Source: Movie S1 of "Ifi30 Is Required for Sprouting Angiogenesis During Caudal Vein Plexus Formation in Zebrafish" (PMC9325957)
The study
The authors inject one-cell-stage zebrafish embryos with a translation-blocking morpholino against Ifi30 or with a standard control morpholino, image the blood vessels of the tail in living embryos, and ask whether Ifi30 has a role in forming the caudal vein plexus (CVP), a venous network in the ventral part of the tail.

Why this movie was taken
It is the control for a matching movie of an Ifi30-morpholino embryo. The embryo is Tg(fli1ep:EGFP-CAAX)ntu666, injected with control morpholino; membrane-targeted EGFP (green) marks the surface of endothelial cells. Single panel, live confocal time-lapse of the tail of an anaesthetised embryo embedded in agarose, stated as 30 to 36 h post fertilization. The printed clock runs from 0:00:00 to about 5:20:17 (h:min:s). Scale bar 40 µm. The frames carry no treatment label; the movie was identified mainly from file order, so the control assignment is likely but not certain.

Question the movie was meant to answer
How do the endothelial cells and vessels of the CVP region behave over this period in a control embryo?

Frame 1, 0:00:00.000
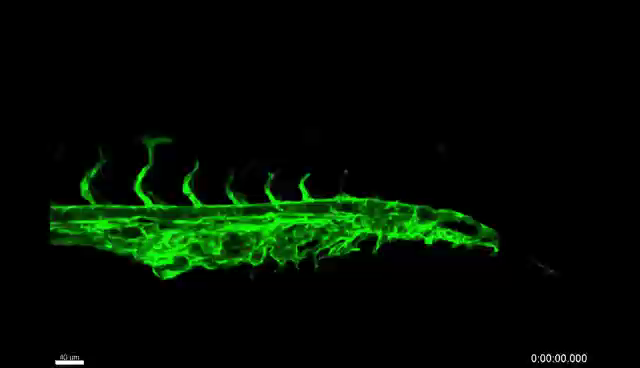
The endothelium of the tail is building two networks at once. The caudal artery runs along the trunk axis and sends intersegmental sprouts dorsally between the somites, while the caudal vein beneath it expands ventrally into the CVP. From other zebrafish work, VEGF drives mainly the arterial sprouts and BMP the venous ones. Venous tip cells migrate ventrally with filopodia, join their neighbours and enclose avascular gaps, making a mesh that carries blood back from the tail and later houses blood stem cells. Ifi30 is known as a lysosomal thiol reductase, and its role in vessels is the question; this embryo, probably the control, supplies the normal course. EGFP-CAAX outlines endothelial membranes, so it shows cell shape and protrusions but not blood flow.

At the start, development is graded from head to tail. One anterior intersegmental sprout has already spread into a T at its dorsal end, where the dorsal longitudinal vessel should form, whereas those nearer the tail tip are short. The anterior and middle CVP is already a deep mesh with dark gaps, and its ventral edge bears pointed sprouts and fine protrusions, so angiogenesis is still active. Toward the tail tip the venous bed is narrower, and artery and vein appear to converge around an open space.

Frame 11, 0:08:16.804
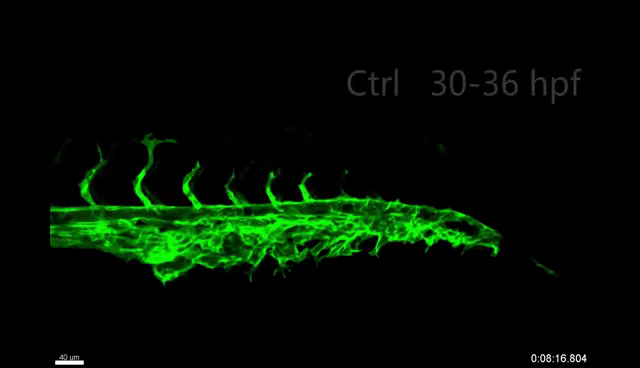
The venous endothelial cells are probing the tissue ventral to them before moving their cell bodies. In about eight minutes, the bulging anterior lobe of the CVP changes from a blunt end to a pointed tip, and mid-plexus sprouts show longer, branched spikes, while the overall depth of the plexus barely changes. Protrusions that form within minutes fit actin-driven filopodia, with migration and joining of cells likely to take longer; in other zebrafish work, BMP signalling promotes such venous filopodia.

The arterial sprouts hardly lengthen. At the T-shaped one, the dorsal cell puts up a small projection and its arms reach slightly further along the body axis, probably seeking neighbouring sprouts. Some gaps in the anterior mesh look narrower or crossed by membrane, but a small shift in tissue depth could produce this, so I would not yet call it fusion.

The "Ctrl 30-36 hpf" label now appearing strengthens the control assignment.

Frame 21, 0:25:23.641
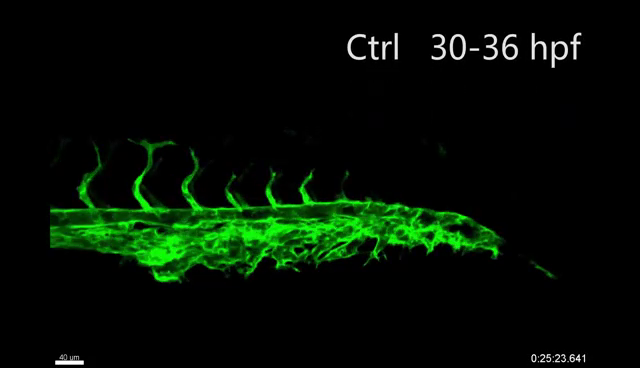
The arterial tip cells are now advancing while the venous front mostly remodels its protrusions. Over about 17 minutes, the sprout just behind the T-shaped one lengthens dorsally by roughly 15 µm and tapers to a fine tip, as expected of a tip cell pulling its stalk along. At the T, the anterior arm sends a thin tip much farther toward the neighbouring sprout, but no join is visible, and the dorsal projection has shrunk to a low bump, so it was probably exploratory. The sprouts nearer the tail tip barely lengthen, preserving the head-to-tail gradient.

Along the ventral CVP, the anterior lobe loses its point and becomes blunt, so that spike did not commit the cell to advance. Mid-plexus spikes shorten or broaden, while a more posterior sprout spreads branched processes. The plexus gains little depth, which fits repeated filopodial extension and retraction, perhaps sampling for BMP or for neighbouring cells. The open space near the tail tip persists.

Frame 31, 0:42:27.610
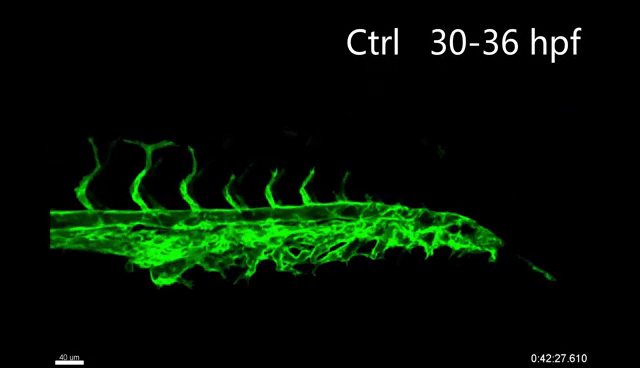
The venous cells toward the posterior half of the CVP appear to be moving from probing to connecting, which is how sprouts become a mesh. The posterior sprout that had spread branched processes now bends forward and meets its neighbour, so a nearly continuous strand borders the ventral edge there and encloses several elongated avascular gaps. A rounded gap in the mid-plexus is also outlined more sharply, having become clearer over successive time points. This looks like anastomosis, probably filopodial contact followed by new endothelial junctions, but overlap in depth could mimic a join, and membrane EGFP cannot show whether these loops have lumens.

Elsewhere the front still explores. The anterior lobe stays blunt but sends a thin spike tailward from its base, and the neighbouring sprout carries fine branches, with little gain in depth. The arterial sprouts have slowed: the T's anterior arm gains only a few micrometres and remains unjoined, and the sprout behind it barely lengthens after its earlier advance.

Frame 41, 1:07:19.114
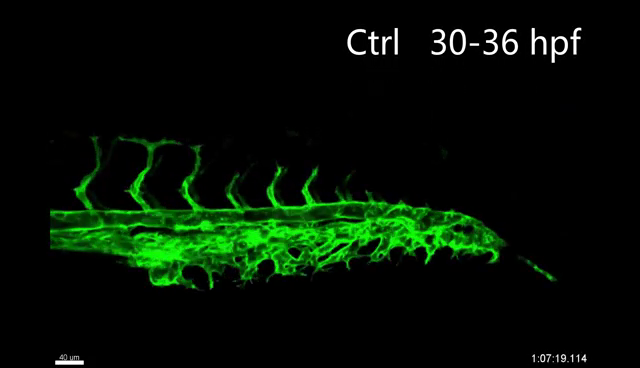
The anterior CVP is now taking in new ventral territory by building a loop around an avascular gap. The endothelial sprout behind the anterior lobe lengthens ventrally by roughly 20 µm in about 25 minutes and curves around a rounded space some 40 µm wide, while a thin process from the lobe reaches toward its tip. The loop looks almost closed, though contact is not certain. Here the sprouts advance and the tissue between them stays empty, so the mesh hole is probably enclosed rather than cut through existing endothelium. A similar arch, still open ventrally, forms beside the mid-plexus sprout as that sprout broadens. The triangular and elongated gaps farther back persist, which supports stable connections there.

Dorsally, the T's posterior arm extends toward the next sprout, whose tapered tip has spread out beside it; the two nearly meet, probably preparing the dorsal longitudinal vessel. Nearer the tail tip the artery itself is separating from the vein, with a dark cleft lengthening beneath it. New short sprouts rise there, one beside a taller, fainter sprout that is probably its partner on the opposite side.

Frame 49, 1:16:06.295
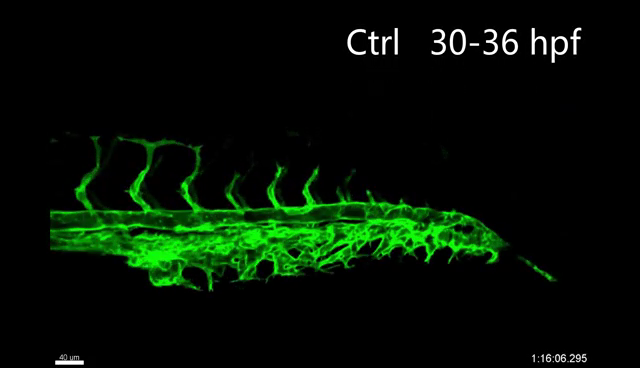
Endothelial tips on both sides of the tail are now reaching for each other, the step before a loop or a new vessel closes. In about nine minutes, the T's posterior arm becomes nearly continuous with the spread tip of the next arterial sprout. This first stretch of the dorsal longitudinal vessel is probably at tip-to-tip contact; a junction and an open lumen would come later, and neither can be shown here.

Ventrally, venous cells close gaps from their outer edge. The mid-plexus sprout sends a process sideways beneath the arch that was open, so its avascular space is now almost enclosed. The anterior lobe's thin process also extends toward the tip of its neighbouring sprout, but a small break seems to remain. Both support enclosure of existing avascular tissue rather than splitting of a vessel.

The triangular gap farther back persists. Near the tail tip, the small arterial sprout is more distinct and slightly taller, so it is probably a lasting sprout, while the middle sprouts barely lengthen.

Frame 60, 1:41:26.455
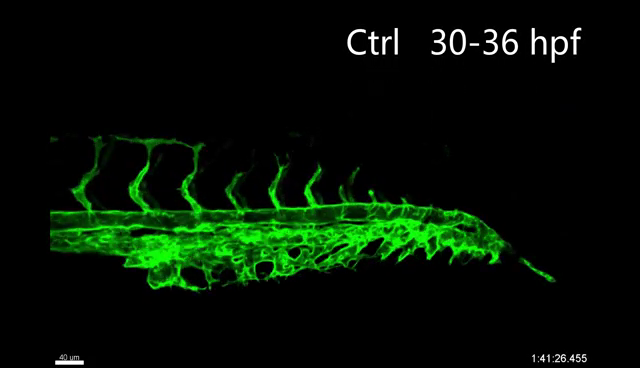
The anterior venous loop now appears to close, adding a new mesh to the CVP. The sprout behind the anterior lobe first swings its long tip tailward and then withdraws that spike, while the lobe's process keeps growing until the two meet along the ventral edge by 1:41. The outgoing tip probably loses its exploratory protrusion as cells change from searching to adhesion, with VE-cadherin junctions forming at such contacts in other vessels. The enclosed space remains dark, which again favours sprouts closing around avascular tissue. The mid-plexus gap is also more completely rimmed and the triangular one persists, though the plexus hardly deepens.

Dorsally, the link between the T's posterior arm and the next sprout has persisted and looks continuous, supporting a stable contact. Its anterior arm gains roughly 10 µm and nearly reaches the neighbouring sprout. A middle arterial sprout, slow until now, raises forked fine protrusions, suggesting its tip cell is exploring again.

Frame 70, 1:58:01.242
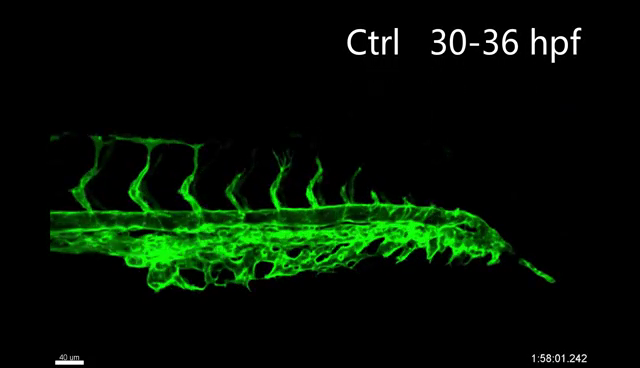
The anterior venous loop is consolidating while the next one forms behind it. By 1:49 the venous cells have drawn its ventral rim into a smooth, unbroken curve running into the neighbouring sprout, and the last of the outgoing spike is gone. This supports real closure, although the join was probably still being completed at 1:41. Tension along newly joined cells may be rounding the rim. Just behind it, fine processes bridge the ventral side of the next gap by 1:49 and form a more substantial, though irregular, border by 1:58. Beside this border, mid-plexus cells send a new spike ventrally, so closing a mesh does not end sprouting at the front.

Dorsally, the T's anterior arm gets its first fine bridge: by 1:49 the neighbouring sprout sends crosswise processes to it and to a faint sprout behind it, probably on the opposite side. The middle sprout's fork becomes a fan of filopodia while its stalk barely lengthens; the sprout behind it advances by roughly 10 µm. The linked pair has straightened, and its posterior member keeps only a short tailward projection.

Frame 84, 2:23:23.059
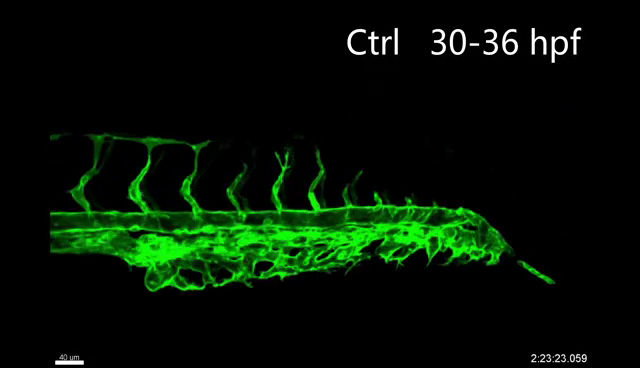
The venous cells are spreading mesh-building tailward while remodelling the meshes they already have. Near the tail tip, separate ventral sprouts branch sideways and begin to meet, so by 2:23 a broken rim encloses small gaps where mostly free spikes stood; some contacts may be overlap in depth. This suggests that the anterior sequence of sprouting, reaching and closing is repeating in younger territory. Farther forward, the second loop's border is thicker and smoother, supporting closure, while the first loop's gap shrinks by about a quarter, though its rim holds. The mid-plexus spike becomes short and blunt by 2:06, so it was exploratory. The triangular gap flattens steadily and loses about 40% of its area, probably as the vessels around it widen or their cells spread.

Dorsally, the middle arterial sprout's fan resolves into two thicker branches, as if its tip cell had kept a few protrusions, and the sprout behind it gains roughly 15 µm. The linked pair's posterior member extends tailward again by about 10 µm, while the next sprout remains too short to meet it.

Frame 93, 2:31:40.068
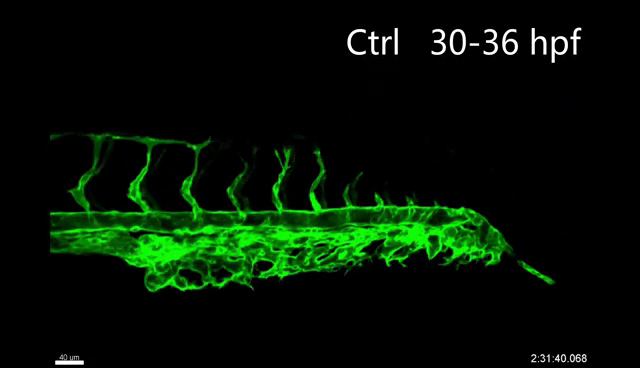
The venous front is still testing its surroundings around meshes that have largely held. In the single time step here, about eight minutes, the mid-plexus endothelium turns its blunt protrusion into a longer, tapered spike pointing ventrally and tailward, so its earlier withdrawal was a pause, not an end to sprouting there. Beside it, the mid-plexus gap that began as an open arch keeps its flattened shape, but its anterior rim thins to a fine strand, probably as cells redistribute. The triangular gap behind that one goes on narrowing. The anterior loops stay enclosed, though the second is smaller. Near the tail tip, one long spike shortens into a broader process and the ventral rim remains broken, so those contacts are not yet settled.

Dorsally, the middle arterial sprout keeps both branches, now with frayed tips, and the sprout behind it develops a small crosswise projection, perhaps its first turn along the body axis. Both stalks barely lengthen.

A rounded profile overlying the ventral part of the artery becomes pointed. This may be a protruding endothelial cell, but the projection cannot establish its identity or vessel of origin.

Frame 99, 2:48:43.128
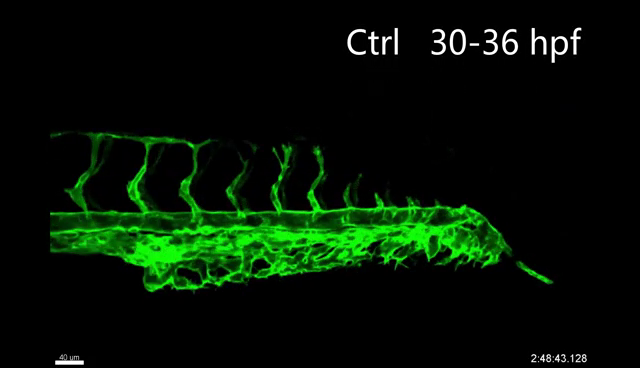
The mid-plexus venous cells are converting an exploratory protrusion into a bridge, extending the loop-building of the anterior CVP tailward. By 2:39 the long tapered spike has gone and short, thin filopodia point ventrally from the same border; by 2:48 a strand runs from there to the endothelium beneath the mid-plexus gap, so the ventral edge looks almost continuous across the former notch. The spike may have found a partner sideways rather than advancing, although overlap in depth could mimic this join. The gap itself becomes rounder and its anterior rim thickens again, so the earlier thinning was reversible remodelling, not loss of the rim. The first anterior loop holds, but the second loses about a third of its open area and the triangular gap behind shrinks to a sliver, so some meshes are closing while others form. Sprouts near the tail tip keep branching without a settled rim.

Dorsally, the linked pair's posterior member swings its upturned tip flatter and tailward, while the next sprout shows a thin forked tip but remains unjoined. The middle sprouts reshape their tips with little stalk growth. The pointed profile over the artery becomes fainter, leaving its identity unresolved.

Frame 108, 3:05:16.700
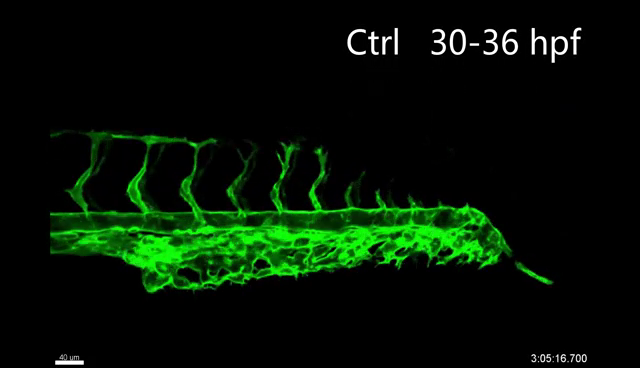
The venous endothelium is losing some of its open meshes forward while it makes new ones near the tail tip. The second anterior loop, open at 2:48, narrows and is crossed by a strand by 2:57, and by 3:05 only two small openings remain, set in faint, broad membrane. The vessels around it are probably widening or their cells spreading across the gap, though depth could contribute. The first loop and the rounded mid-plexus gap stay open, and the bridge below that gap persists as a substantial border, which supports a real join. Only short filopodia project there, and the plexus hardly deepens.

Near the tail tip, the star-shaped cluster of spikes thickens and webs together at its base by 2:57, and by 3:05 blunter processes surround several dark gaps more completely. Cell bodies are probably following paths their filopodia explored, though several ends remain free.

Dorsally, the linked pair's posterior member pushes its tip slightly tailward while the next sprout shows a clearer fork, but a gap still separates them. The middle sprout's two branches draw closer, and the short sprouts nearer the tail tip rise by only a few micrometres.

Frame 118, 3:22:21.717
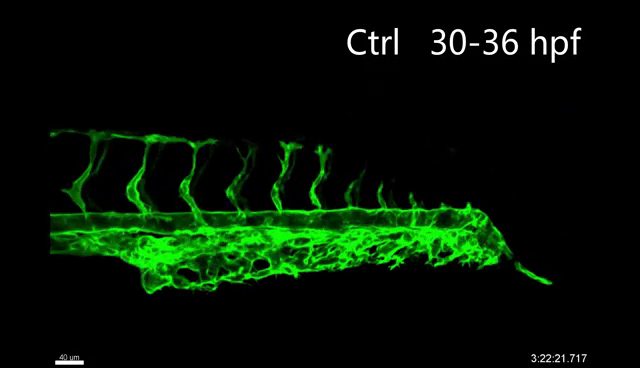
The arterial tip cells are turning from dorsal growth to spreading along the body axis, while younger sprouts nearer the tail tip are still climbing. By 3:22 the middle sprout's two branches have merged into a short crossbar, and the sprout behind it has opened a small T. This repeats the anterior sequence and suggests they have reached the level of the future dorsal longitudinal vessel. A short sprout farther back rises by roughly 10 µm and tapers, its neighbour rises slightly, and the faint, probably opposite-side sprout just behind the new T extends a thin tip dorsally. A membrane line crossing the artery nearer the tail tip becomes clearer; it could be a cell border or an overlying process. The linked pair's posterior member still does not meet the forked sprout.

The posterior venous cells subdivide or narrow dark gaps with new strands, although depth overlap could contribute. One ventral sprout there ends in a small fan of branches, so the front stays open. Farther forward, the first loop and the mid-plexus gap hold, the second loop is reduced to small openings and the triangular gap is no longer resolved. The border under the loops thickens, and a short, blunt protrusion reappears at the mid-plexus edge. Overall depth barely changes.

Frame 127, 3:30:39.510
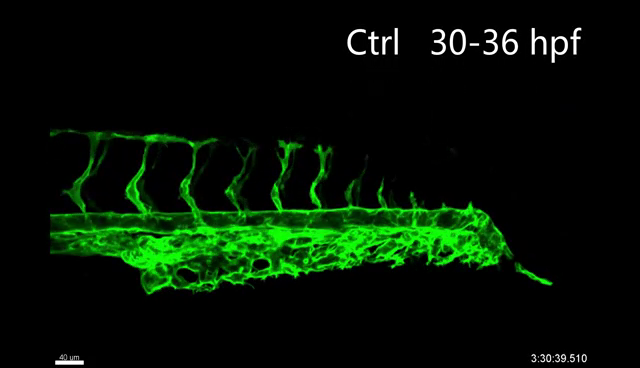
The venous cells along the ventral CVP are switching back to probing, while the main meshes behind them hold. Within one time step of about eight minutes, the border between the second loop and the mid-plexus becomes more ragged, with several short protrusions, and a thin filopodium pointing ventrally and tailward becomes distinct. The blunt mid-plexus protrusion shrinks into this fringe, so it was exploratory as well. The cells that built this rim therefore remain motile after joining, probably still responding to a ventral cue such as BMP. The mid-plexus gap changes little and stays fully rimmed, and the first anterior loop stays open, so probing at the edge does not undo the connections behind it.

Dorsally, the faint sprout just behind the newest T climbs by nearly 10 µm. It runs back to the artery beside a brighter, shorter sprout that hardly changes, so it is more likely the partner on the opposite side than a process of the near one. The T-shaped sprouts and the linked pair's gap to the forked sprout are essentially unchanged.

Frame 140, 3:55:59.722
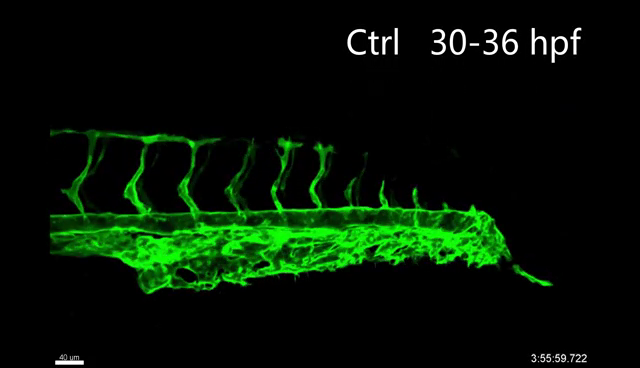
The posterior venous cells are turning free branches into very small loops, while the older mid-plexus mesh tightens. By 3:47 the ventral fan near the tail tip has curled into a ring around a tiny dark gap, which narrows by 3:55. A neighbouring gap closer to the tip also becomes rounder and more fully rimmed. Neighbouring sprouts are probably joining sideways, then spreading over the enclosed space, though depth overlap could mimic both. The mid-plexus gap flattens and loses about 40% of its area, so even a stable mesh is still being reshaped, perhaps as the vessels around it widen. The long filopodium below has gone and a broader spike points tailward farther forward, but the anterior loop stays open at nearly constant size.

Dorsally, a short sprout near the tail tip rises by roughly 5 µm and thickens, so its stalk is advancing. The forked sprout is reduced to a single fine tip, and the linked pair's arm gains only about 5 µm toward it. The faint opposite-side sprout behind the newest T continues to climb.

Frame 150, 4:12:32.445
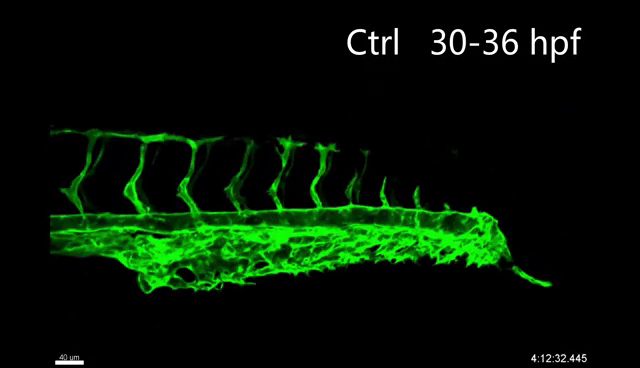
The anterior venous endothelium is remodelling its established lobe while cells along the ventral border keep probing. The lobe, broadly filled with membrane signal through 4:04, shows by 4:12 a dark pocket beneath its outer rim, with dense membrane massed on its inner side. Its cells may be pulling apart around a space, or a lumen may be widening, but membrane EGFP cannot distinguish these, and a depth shift could contribute. The adjoining loop narrows slightly yet stays enclosed, and its ventral border roughens into short, curved processes. The tailward spike thins and lengthens by several micrometres, while short points line the edge behind it.

Near the tail tip, the tiny ring loses its clear dark centre and separate spikes project there again. Its cells may have covered the gap or reopened the contact, so that closure was not a settled mesh.

Dorsally, the two T-shaped sprouts extend arms toward each other without joining. The faint opposite-side sprout gains a small crossbar, continuing the turn along the body axis, while its shorter near-side partner rises by nearly 10 µm; the sprouts nearer the tail tip rise only slightly.

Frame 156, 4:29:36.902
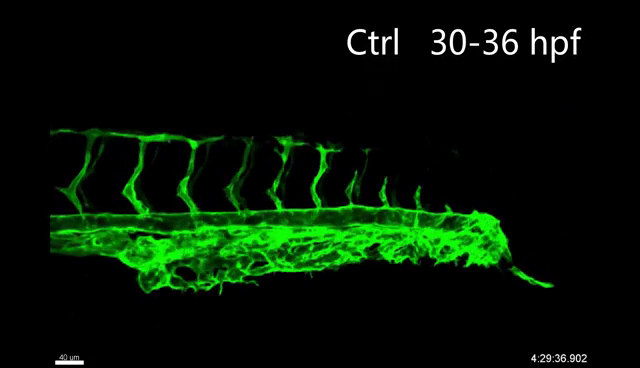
The venous endothelium remains exploratory at its front while the meshes behind are reshaped. By 4:21, cells on the border behind the anterior loop extend a thin process roughly 15 to 20 µm ventrally, and it is still there at 4:29. A shorter spike appears farther back on the mid-plexus edge. The process is probably filopodial, since the border itself barely advances; the older tailward spike changes little. The anterior loop widens by about a quarter, and the flattened mid-plexus gap keeps its size.

The anterior lobe's dark pocket persists and by 4:29 has spread through most of a rounded outline crossed by faint strands. This steady growth fits a widening lumen or thinning of the overlying cells better than a brief rearrangement, but a depth shift is not excluded. Near the tail tip, several fine ventral spikes become blunter and dark gaps between strands persist, suggesting that remodelling continues there.

Dorsally, the two T-shaped sprouts make their first apparent contact: a very fine thread runs from the middle sprout's arm to the newest T at 4:21 and 4:29, probably a filopodial bridge. The younger sprouts hardly rise, so stalk growth is slow at present.

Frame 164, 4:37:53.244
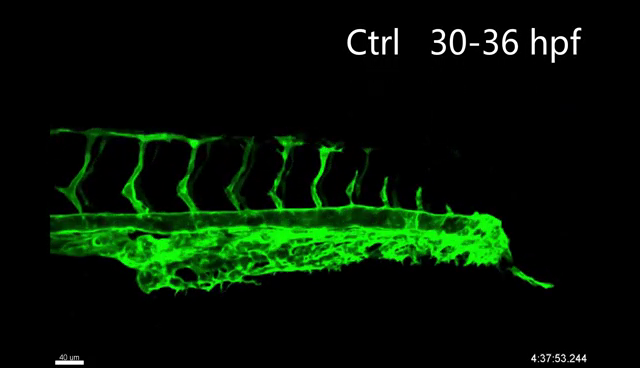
The venous cells are pulling back their longest probes while keeping the meshes behind them. In this single time step of about eight minutes, the thin process behind the anterior loop shortens and the mid-plexus spike almost disappears, so neither led cell bodies ventrally. The anterior loop stays enclosed. Near the tail tip, several small pointed protrusions reappear along the ventral edge, so probing continues there.

The anterior lobe keeps its rounded membrane outline and its interior darkens further. A widening space, cell rearrangement and a depth shift all remain possible.

Dorsally, the newest T thickens into a wedge where its stalk meets the crossbar, probably as the tip cell's body spreads along the body axis, while the shorter sprouts barely rise. The fine thread that ran from the middle sprout's arm to this T is gone, so that contact was transient. Beneath one of the short sprouts, the membrane line crossing the artery gains a second, web-like strand alongside it. An endothelial cell may be spreading over the arterial wall or changing its borders, but the projection cannot show which.

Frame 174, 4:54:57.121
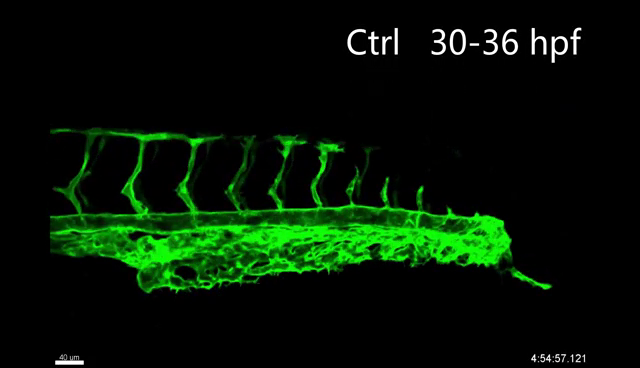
The tip cell of the newest T is probably shifting its body from the stalk into the crossbar, the bulky part of the turn along the body axis. At 4:46 a rounded, knot-like swelling sits just beneath the crossbar; by 4:54 it is much smaller and the crossbar is a thick block. Mitotic rounding could also make such a swelling, but no daughter cells can be distinguished. The lower stalk now shows two parallel membranes, from either a widening space or adjacent cells. The T still does not join its anterior neighbour, and the short sprouts hardly rise.

The venous cells mainly reshape existing meshes. The anterior loop becomes slightly rounder and stays enclosed, and elongated gaps in the posterior half are more clearly divided by strands. Short points return along the mid-plexus edge, while the older tailward spike keeps its length. The anterior lobe's interior has grown darker in each step since 4:29, so this is a sustained change, but a lumen remains unproven.

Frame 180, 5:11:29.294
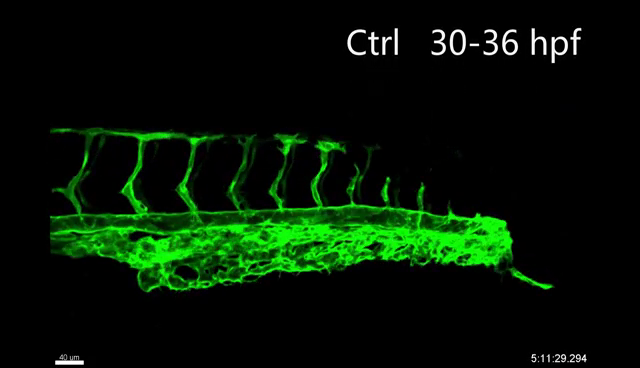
The arterial cells nearest the tail tip are resuming slow dorsal extension, while the venous cells mainly reshape meshes they already have. The last well-formed short sprout thins and rises by roughly 5 µm, and the small bud behind it extends a fine process by nearly 10 µm, probably filopodial, so the youngest sprouts are still exploring. Beneath the first of these, the web-like strand over the artery is gone and one membrane line remains, suggesting a transient protrusion. Farther forward, a sprout's base now trails a thin oblique strand across the artery; this could be a spreading endothelial cell or a venous sprout approaching, and the projection cannot separate them. The newest T's crossbar opens from a solid block into a membrane outline around a darker centre, perhaps a forming lumen or two cells lying side by side; it does not join its neighbour.

Ventrally, the anterior loop stays enclosed and the lobe keeps its darker interior. The older tailward spike shortens, and only small points remain along the mid-plexus edge, so the plexus gains almost no depth.

